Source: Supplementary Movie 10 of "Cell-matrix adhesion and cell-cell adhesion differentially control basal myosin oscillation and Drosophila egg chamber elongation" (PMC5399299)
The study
The authors film the basal side of the follicle cells, the epithelium around the Drosophila egg chamber, in dissected, live-cultured egg chambers. They ask how cell-matrix and cell-cell adhesion relate to basal non-muscle myosin II (MyoII). One tool is LARIAT, a blue-light system designed to trap GFP-tagged proteins in clusters.

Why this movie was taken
It is the control without LARIAT (label "No LARIAT"), a wild-type follicle cell given the same blue light. All β-Integrin, a cell-matrix adhesion protein, is GFP-tagged (homozygous β-Integrin-GFP); MyoII is tagged with mCherry. Left panel: merge, Integrin green and MyoII red; middle: Integrin alone, grey; right: MyoII alone, grey. Confocal imaging, with the basal focal plane about 1 µm beneath the basal surface; the 488 nm laser both images GFP and gives the light pulses. One frame every 30 s, clock from 0' to 20'. Scale bar 5 µm. Egg chamber stage and axis orientation are not stated for this movie.

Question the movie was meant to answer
Without LARIAT, what do the β-Integrin and MyoII signals do, in level and position, during repeated blue-light illumination?

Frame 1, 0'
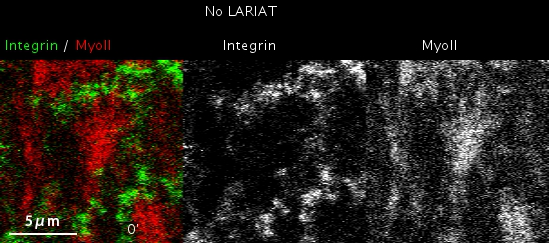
Each follicle cell is anchored by its basal face to the basement membrane around the egg chamber. In this epithelium generally, parallel basal actin bundles carry MyoII and end in integrin adhesions, which link through talin and other adaptors to actin inside the cell and bind matrix outside. MyoII pulls on the bundles and the adhesions hold their ends. At mid-oogenesis, basal MyoII is known to rise and fall over several minutes, out of step between cells, helping squeeze the chamber into an elongated shape (PMC7961075); the stage here is not given.

The cell at the centre shows this layout. β-Integrin forms clusters in two irregular bands at its opposite ends, with weaker signal along one side and little in the middle. MyoII lies between the bands but does not fill the space: it is densest in one patch of streaks in the half nearest the upper band, a fainter streak runs from that patch toward the lower band, and the part of the cell away from the integrin-marked side is nearly empty. MyoII overlaps little with integrin. The cell is therefore probably already contractile, but one frame cannot tell whether MyoII is rising or falling. Neighbouring cells beyond both bands also carry MyoII.

With no LARIAT to trap integrin-GFP, the blue light should leave the adhesions unclustered. The control tests whether light, bleaching or time alone alters either protein, against MyoII's own possible fluctuations.

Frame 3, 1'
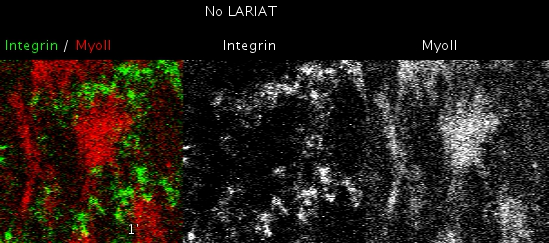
The central cell is loading more MyoII onto its basal cortex, so it is probably in the rising phase of a contraction. Over one minute its MyoII patch brightens and widens sideways, filling in to a broad, dense block, while its position between the two integrin bands barely changes. Spreading across the bundle axis suggests that neighbouring actin bundles are gaining myosin too. Known work in this tissue points to Rho1 and Rho kinase, which promote MyoII filament assembly by phosphorylating its regulatory light chain. Inward crowding of existing myosin could contribute, but would not by itself explain the widening. The long MyoII streak to one side also sharpens into a more continuous cable, whereas MyoII in the neighbour beyond the lower band does not rise, so the gain is local.

β-Integrin clusters flicker in detail but hold their bands at similar strength. The first light exposures therefore neither gather integrin into the cell interior nor stop MyoII from accumulating.

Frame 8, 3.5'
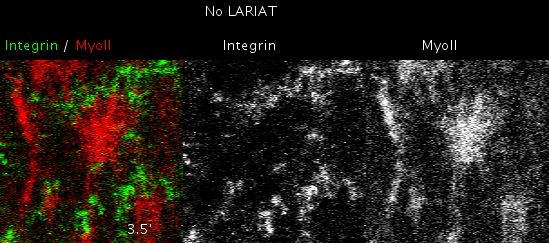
The central cell reaches its first MyoII peak and starts to unload its basal bundles. The patch keeps brightening until about 2', holds until 2.5', then dims over successive frames to 3.5', its core and margins together losing about an eighth of their signal. Loss across the whole patch suggests that myosin is leaving the bundle array generally rather than only at its edges. In other work on this tissue, myosin phosphatase gathers on the basal MyoII about a minute after it accumulates and shuts it off (PMC5865161), so phosphatase is probably gaining on Rho kinase here, though neither is imaged and the drop is still small.

The cable to the side redistributes its MyoII: its upper stretch concentrates into a bright, narrow segment while its lower stretch thins. MyoII in the neighbour beyond the upper band also fades. Such opposite local changes argue against mCherry bleaching as the whole explanation.

β-Integrin still marks both ends of the cell. The middle of the upper band looks somewhat fainter and more diffuse, as does the signal along one side; adhesion turnover, mild GFP bleaching or a small focus shift could each explain this. Integrin has not collected into large new clusters, as expected without LARIAT.

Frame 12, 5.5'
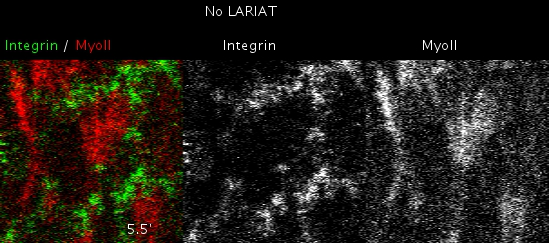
The central cell is now clearly unloading MyoII from its basal bundles. The patch dims in every frame from 3.5' to 5.5', losing about a third of its signal above the surrounding cell, and its dense block loosens into fainter streaks along the bundle axis. Both halves lose myosin; the lower half and core stay brightest because they started brightest. The patch fades roughly in place rather than travelling toward either integrin band, so myosin is probably leaving the bundles by filament disassembly, as phosphatase outpaces Rho kinase, rather than sliding along them.

The upper stretch of the side cable stays bright while its lower stretch weakens, so uniform mCherry bleaching cannot explain the patch's loss, though it may add to it.

β-Integrin does not follow MyoII down. Both bands and the small clusters along the side persist, and the upper band is as distinct as before, so its faintness at 3.5' was probably a fluctuation rather than progressive bleaching. A compact integrin cluster has also begun to stand out in the upper band, at the patch's upper corner. The adhesions thus remain in place while myosin falls.

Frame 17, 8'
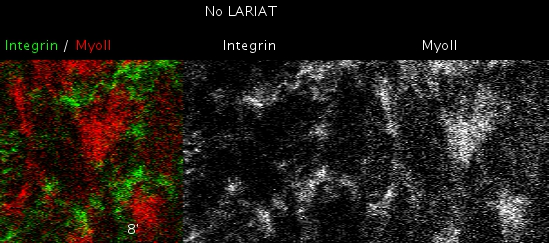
The central cell reaches the trough between two MyoII pulses and begins to reload. Its basal patch is faintest and streakiest around 6' to 7', lowest near 6.5', when it still holds about half the signal above its surroundings that it had at the 2' peak. By 8' it has regained only about a fifth of that loss, as a wedge in the same place, tapering toward the lower integrin band. The bundles therefore never empty, and reloading probably builds on an array that stayed in place as Rho kinase activity again outpaces phosphatase; in other work, basal Rho kinase rises about a minute ahead of MyoII (PMC5865161).

The neighbour beyond the lower band gains MyoII more strongly, by about a quarter, while the side cable's upper stretch dims and shortens and its lower end brightens. These opposite changes point to local control and show that blue light is not simply suppressing myosin.

β-Integrin keeps its bands and side cluster, but its brightest sites lose about a tenth of their signal between 6.5' and 7.5' and look softer. MyoII detail does not blur at the same time, so bleaching or turnover is more likely than a focus change shared by both proteins. MyoII thus recovers without a matching rise in the bands.

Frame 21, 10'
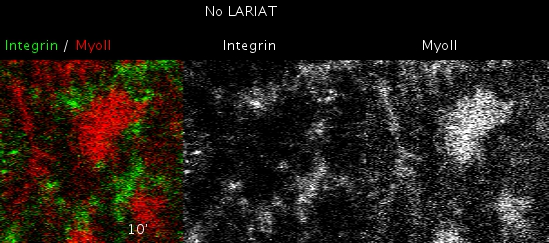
The central cell has gone well beyond recovery and is driving a second, strong loading of MyoII onto its basal bundles. From 8' to 10' its patch brightens in every frame, most of all across the shoulder facing the upper integrin band, which gains about two-thirds, and least in its lower half, until separate streaks merge into one dense block. Its lower tip hardly moves, so new myosin is probably assembling on bundles nearer the upper adhesions, with Rho kinase activity likely still high. Contraction could also crowd existing bundles together.

Beyond the lower band, one neighbour's MyoII peaks at about 9' and falls by 10', while a second neighbour at the edge of the view loads until 10', roughly with the central cell. The side cable's bright upper stretch thins and the neighbour beyond the upper band fades, so a focus or illumination change cannot easily explain the rise. The low near 6.5' and this regrowth fit the several-minute myosin pulses known in this tissue.

β-Integrin keeps its main sites, but the upper band becomes patchier as the rest of it fades, while its compact cluster at the patch's upper corner brightens and sharpens. This may be local adhesion remodelling under load. The bands as a whole do not rise with MyoII.

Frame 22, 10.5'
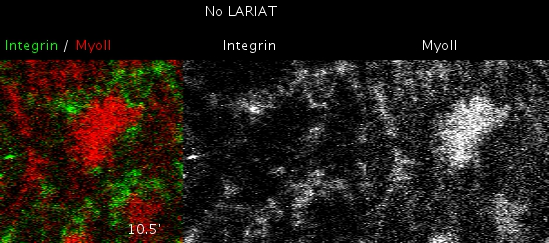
The central cell holds its second MyoII load at or near its peak. Its basal patch stays a single dense block, slightly brighter and more uniform than at 10', with no clear sign of unloading, so Rho kinase activity probably still matches or exceeds phosphatase activity. In this one step the patch, both integrin bands and the neighbours all shift together by about 0.4 µm. The tissue has moved as a whole, and the patch is no closer to either adhesion band, so there is no sign of myosin sliding along the bundles.

One neighbour beyond the lower band loses about a tenth of its MyoII while the central cell stays loaded, consistent with each cell regulating its myosin separately, although one 30 s step is close to the flicker.

β-Integrin keeps its sites at both ends and beside the patch, with the corner cluster still the brightest point of the upper band. Neither band rises with the myosin peak, and integrin does not collect into the cell interior.

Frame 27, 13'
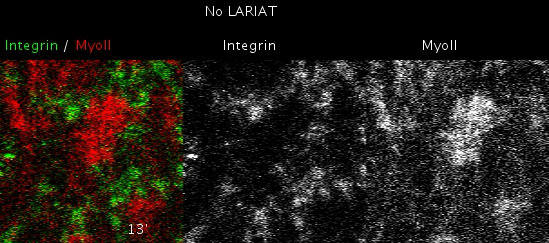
The central cell passes its second MyoII peak and begins to unload its basal bundles again. The patch is brightest near 11' and stays dense until about 12', then dims and narrows by 13', thinning most at its waist, by about a quarter, so that two looser lobes remain along the bundle axis. Both ends stay in place, so the myosin is probably disassembling on anchored bundles as phosphatase overtakes Rho kinase, rather than sliding toward an adhesion. The two peaks, near 2' and 11', are about 9 minutes apart, which fits a recurring pulse better than a steady light effect.

The side cable loses MyoII from its lower stretch but gathers it in a short upper segment, so bleaching or focus alone cannot explain these changes.

β-Integrin keeps its sites as MyoII falls. The upper-corner cluster is near its brightest at 11' to 12.5' and becomes rounder, while the lower band looks more broken, within earlier flicker. This cell has no LARIAT, so the cluster shows that a single adhesion site can become compact and bright under blue light without light-induced trapping.

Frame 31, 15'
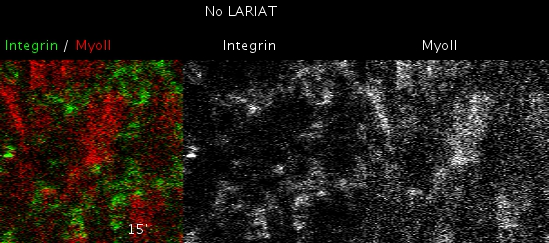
The central cell keeps unloading MyoII, down to a second trough. Its patch dims and separates into streaks along the bundle axis until about 14.5', and at 15' it is still as low as at the first trough near 6.5'. The myosin that remains lies in a narrower strip. The upper half and shoulder lose most, whereas the lower half stops falling at 14.5', and from 14' a faint MyoII streak runs from its lower tip toward the lower integrin band. Bundles there are probably retaining or gaining some myosin while disassembly continues elsewhere; myosin sliding along them cannot be excluded.

The side cable stays bright and thins into a longer, straighter line, perhaps under tension, so bleaching alone again cannot explain the central loss.

A small β-Integrin cluster at the patch's lower tip, faintly present since the start, becomes clearer from 13.5' and persists, possibly an adhesion anchoring the bundles that end there. The upper-corner cluster dims by 15' as MyoII falls, though this is one coincidence and it did not follow the first pulse. The bands stay in place, so most integrin does not follow MyoII's fall.

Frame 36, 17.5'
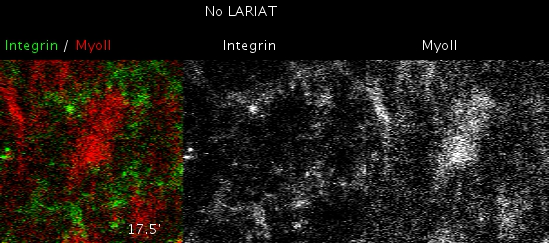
The central cell starts a third loading of MyoII onto its basal bundles, beginning at its lower end. The lower half recovers slowly from 15' and fills in faster from 16.5', while the upper half keeps fading until 16.5'. By 17.5' the lower half is a dense mass with a broader, weaker extension toward the upper integrin band. The second loading built up mainly near the upper adhesions, so Rho kinase activity probably rises in different parts of the bundle array from pulse to pulse. In other work, basal Rho kinase appears first at the cell junctions and then spreads inward over the MyoII area (PMC5865161), which could give such end-first loading. The lows near 6.5' and 15' to 16' are about 9 minutes apart, matching the spacing of the earlier peaks.

Neighbours do not act together: MyoII fades beyond the upper band, stays level in one cell beyond the lower band, and rises to about 17' in a second one there. The central rise is therefore not a field-wide brightening.

β-Integrin continues a slow decline rather than rising with MyoII: both bands are faint and diffuse by 17.5', though the compact upper cluster persists. GFP bleaching, turnover or a slight focus change could explain this. The small cluster at the patch's lower tip dims as MyoII reloads there, so its link to the bundles remains uncertain.

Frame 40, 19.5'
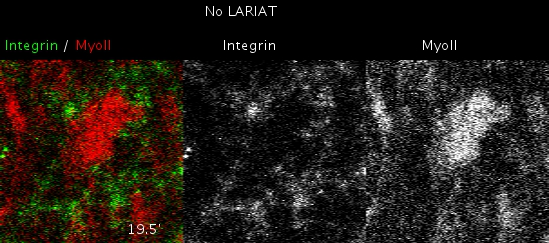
The central cell brings its third MyoII loading close to the level of the earlier peaks. The patch first evens out along the bundle axis at 18', then broadens from 18.5', and by 19' to 19.5' is a dense block with a new shoulder beside the upper integrin band. Loading that began in the lower half thus extends to bundles nearer the upper adhesions, probably as Rho kinase activity spreads, although contraction may also pack bundles together. This high comes at least 8 minutes after the second, fitting a recurring pulse and showing that repeated blue light and mCherry bleaching have not exhausted the response.

One neighbour beyond the lower band changes little while a second one there unloads, so cells in the same field now move in different directions. The side cable keeps most of its MyoII in a short upper segment.

β-Integrin keeps its dim, patchy bands and the upper-corner cluster, which brightens again somewhat. The small lower-tip cluster is visible at 18.5' to 19' while MyoII is high, so its brightness flickers independently of loading. The bands do not rise with this pulse, and no new aggregates form.

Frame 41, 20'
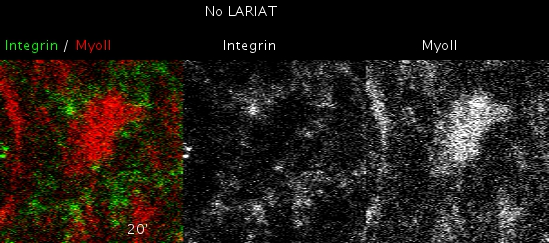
The central cell ends the movie still at its third MyoII high. Its basal patch stays dense and in place over this 30 s step. The lower half looks slightly grainier and its margin looser, but this is within flicker, so unloading cannot yet be claimed. The side cable's MyoII extends from its short upper segment into a longer, thinner line, another local redistribution.

β-Integrin keeps the upper-corner cluster, the small cluster at the patch's lower tip and a broken lower band, with no new aggregates inside the cell.

Over 20 minutes, then, this cell loads MyoII about every 9 minutes, to nearly the same height each time, probably through shifting Rho kinase and phosphatase balance. Integrin instead declines steadily: the upper band outside its corner cluster loses about half its brightness and the lower band about a third, while the sites stay in place. Blue light alone therefore neither traps integrin in new clusters nor stops the myosin pulses here. One cell without a dark control cannot show that light leaves pulse timing or strength unchanged.

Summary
Follicle cells grip the basement membrane through β-Integrin adhesions, which generally anchor the ends of basal actin bundles; MyoII pulls on those bundles. The central cell repeatedly loads and unloads MyoII on a patch that stays between its two integrin bands. MyoII rises to a first high near 2', falls to a low near 6.5', returns to an equal high near 11', falls to a low at 15' to 16', and is nearly as high again at 19' to 20', when the movie ends. The highs are roughly 9 minutes apart. At each low the patch keeps about half of its peak signal above the surrounding cell, and it brightens and fades in place, so myosin probably assembles and disassembles on anchored bundles. Other work explains such pulses by Rho kinase rising about a minute before MyoII and myosin phosphatase about a minute after (PMC5865161); neither is imaged here. Neighbouring cells change on different schedules, although one runs partly in step. β-Integrin declines gradually: the upper band loses about half its brightness and the lower band about a third, while one compact cluster in the upper band brightens. The sites stay in place.

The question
Largely answered for this cell. Without LARIAT, MyoII keeps pulsing to nearly the same height under repeated blue light, and its main patch hardly changes position. β-Integrin stays at the cell's ends and along one side, but is weaker, more diffuse and less punctate at 20' than at 0'. The study's LARIAT movie differs in both respects: integrin becomes more punctate within about 5 minutes, still along the bands rather than in the interior, and MyoII falls to about half by 17' with only a brief rebound. The study's talin-GFP control, also without LARIAT, pulses MyoII about every 8 minutes while talin dims, so steady adhesion-marker loss with continuing pulses is not peculiar to this cell. Bleaching, turnover or focus could explain that loss; MyoII stays equally sharp, which makes focus less likely. Without a dark control and more cells, the movie cannot show that light has no effect on either protein.

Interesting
First, one β-Integrin cluster at the patch's upper corner stands out from about 4', brightens until about 12' and persists to 20' while the surrounding band fades by half. It may be a long-lived, load-bearing adhesion that keeps recruiting integrin, or an internalised aggregate. Confidence is high that it brightens and persists, low on the cause; FRAP of integrin and talin, with and without Rho kinase inhibition, would test this.

Second, MyoII loading starts in different places: the second builds mainly toward the upper band, the third from the lower end and then spreads upward. Rho kinase may enter from different ends of the cell in different pulses. Rho1 activity itself is reported not to pulse basally (PMC5865161), so the test is to image Rho kinase-GFP with MyoII and F-actin in z-stacks. Confidence is moderate in the pattern, low in the cause, with one cell.

Third, MyoII in the side cable shifts between upper and lower segments while the central patch changes separately. The cable may be regulated locally, or belong to another cell or its border. Confidence is moderate in the redistribution, low in its identity; a membrane marker would place it, and laser cuts would test its tension.

